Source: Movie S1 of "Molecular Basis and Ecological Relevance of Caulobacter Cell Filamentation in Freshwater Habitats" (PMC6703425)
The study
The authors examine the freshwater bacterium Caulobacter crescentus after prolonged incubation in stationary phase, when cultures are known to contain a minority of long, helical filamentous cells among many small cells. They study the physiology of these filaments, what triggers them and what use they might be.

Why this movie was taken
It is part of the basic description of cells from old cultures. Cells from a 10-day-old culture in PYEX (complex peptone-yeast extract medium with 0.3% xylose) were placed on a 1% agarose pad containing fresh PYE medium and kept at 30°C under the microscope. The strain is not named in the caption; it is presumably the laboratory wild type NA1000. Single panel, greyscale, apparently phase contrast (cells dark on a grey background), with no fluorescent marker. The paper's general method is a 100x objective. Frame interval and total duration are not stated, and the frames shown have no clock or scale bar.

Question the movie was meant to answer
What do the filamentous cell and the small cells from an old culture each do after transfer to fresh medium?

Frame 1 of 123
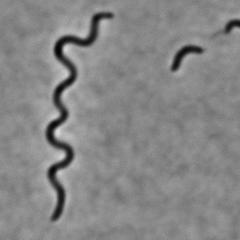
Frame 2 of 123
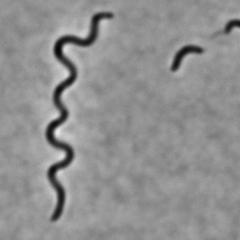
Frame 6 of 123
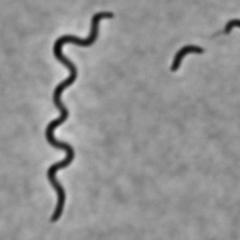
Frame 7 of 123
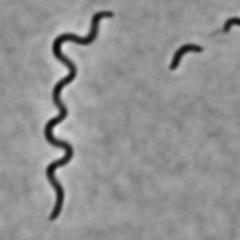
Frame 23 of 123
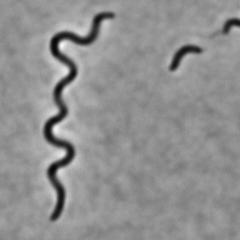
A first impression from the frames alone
The filament regrows without a visible lag while both small cells from the same old culture stay inert. Seen: the filament gains contour from the first frames and its lineage more than doubles in length, while the curved small cell keeps its length, curvature and pose to frame 123. The edge cell also shows no clear growth. All cells share the same pad and nutrients, so the difference lies in the cells. Inference: the filament may have stayed metabolically competent during stationary phase, while the small cells are dead, dormant or in a long lag. Only one filament and one fully visible small cell are available, so this is not a population statement.

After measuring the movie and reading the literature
Old filament regrows; one small neighbour stays inert
On fresh medium the one long bacterial filament from a ten-day-old culture grew slowly from the start and then sped up about threefold, while the one fully visible small neighbour barely changed; the paper already reports this contrast, and the supposed second inert small cell is a longer wavy cell cut off by the edge of the movie.

After ten days in stationary phase, a Caulobacter culture holds a few long helical filaments among many small cells. The first reader saw the filament regrow at once on fresh medium while two small cells stayed inert, and inferred that the filament had stayed metabolically competent. No viability or activity reporter was imaged, so that cause is untested here; the movie shows only what one filament and one whole small cell did.

That contrast is real. The filament's contour grows from 307 to 393 px between frames 2 and 70, and its lineage area rises 3.1-fold by frame 123. The curved small cell keeps its longest diameter (37.0 and 37.2 px) and shape. Its measured area does creep up, at 0.0003 per frame, about fifteenfold below the filament's early rate; focus or halo drift is the likely reason, though slight swelling cannot be excluded.

Two parts need correction. First, "without a visible lag" is only half right. Length increases from the first usable frames, but the area growth rate rises about threefold, from 0.0046 to 0.0142 per frame. Recovery is gradual. Matching the movie to Fig. 1D suggests about 3 minutes per frame, which is my inference, and the time between mounting and frame 1 is unknown.

Second, "both small cells" falls to one. Fig. 1D's wider field shows the edge cell continuing through another bend and out of the picture, so it is longer than it looks and could be a filament. Relative to the curved cell it slides about 6 px inwards without its visible end elongating. My first test suggested that its stalk-like appendage stayed put; a longer measuring line showed its outer end moving about 3.5 px too. Growth of the hidden part, a push by a neighbour, pad movement and simple displacement all remain open.

The likeliest explanation is that the filament was alive and active and the small cell dead, with a long dormancy the main rival. The support comes from the paper. It shows this very field in Fig. 1D, states that most small cells could not resume growth, and plots resumed division near zero for small cells against about 70% for filaments. Live/Dead staining in spent medium gives the same split, and the translation factor EF-Tu is nearly lost from old small cells but kept in filaments. The paper credits an earlier study with the viable-filament finding. Mixed regrowth after long stationary phase is known in E. coli.

The other two movies show biofilms and cannot test the finding. This is the source paper's own stated result and scores low.

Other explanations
1) The small cell is dormant or in a lag longer than the movie (about 20%). For: dark, intact outline; a minority of small cells stain live. Against: near-zero division recovery of small cells in the paper. Longer imaging would decide; not available.
2) The filament has no lag at all. Partly rejected: no zero-growth interval, but threefold acceleration, and the time between mounting and frame 1 is unknown.
3) Early filament growth is focus or contrast drift. Unlikely (<5%): length rises as well as area, while the control cell's area drifts about 15-fold more slowly.
4) What the edge cell is doing. Undecided: growth of its hidden part (about 40%), or a push by an unseen neighbour, local pad deformation or simple displacement of an inert cell (together about 60%). For growth: it slides about 6 px, more than its appendage end does. Against: the visible end does not elongate and the appendage moves too.

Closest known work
PMC6703425 (source, opened) is the nearest: same movie, same contrast, same explanation, with population numbers; it credits Wortinger et al. (its ref. 15, not found in PMC, a check, not opened) with filaments being the viable fraction. Left over as not stated there: the graded threefold acceleration of one filament, and the warning about the edge cell. PMC8858994 (opened): E. coli from prolonged stationary phase split into immediately growing, delayed and nongrowing cells on fresh pads, with gradual acceleration of growth; same kind of heterogeneity, no filament/small-cell split in the passages read. PMC4822139 (abstract only): growth-resumption timing differs among isogenic E. coli cells. PMC9632790 (opened): Caulobacter stationary-phase survival through gene transfer agents; different question.

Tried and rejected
A check's small-cell length and area included image-border pixels; length discarded and remeasured. Background-texture registration as a pad reference: low agreement late in the movie and does not follow the small cell, not used. First stalk test used a line that began too close to the stalk end, so it could not see retreat; repeated on a longer line, the end does move about 3.5 px, against my first reading. Edge-cell visible area as growth: rejected because the border cuts it. Edge-cell width +14% against +8% for the inert control: too close to focus and halo change. Other movies checked: no recovery.

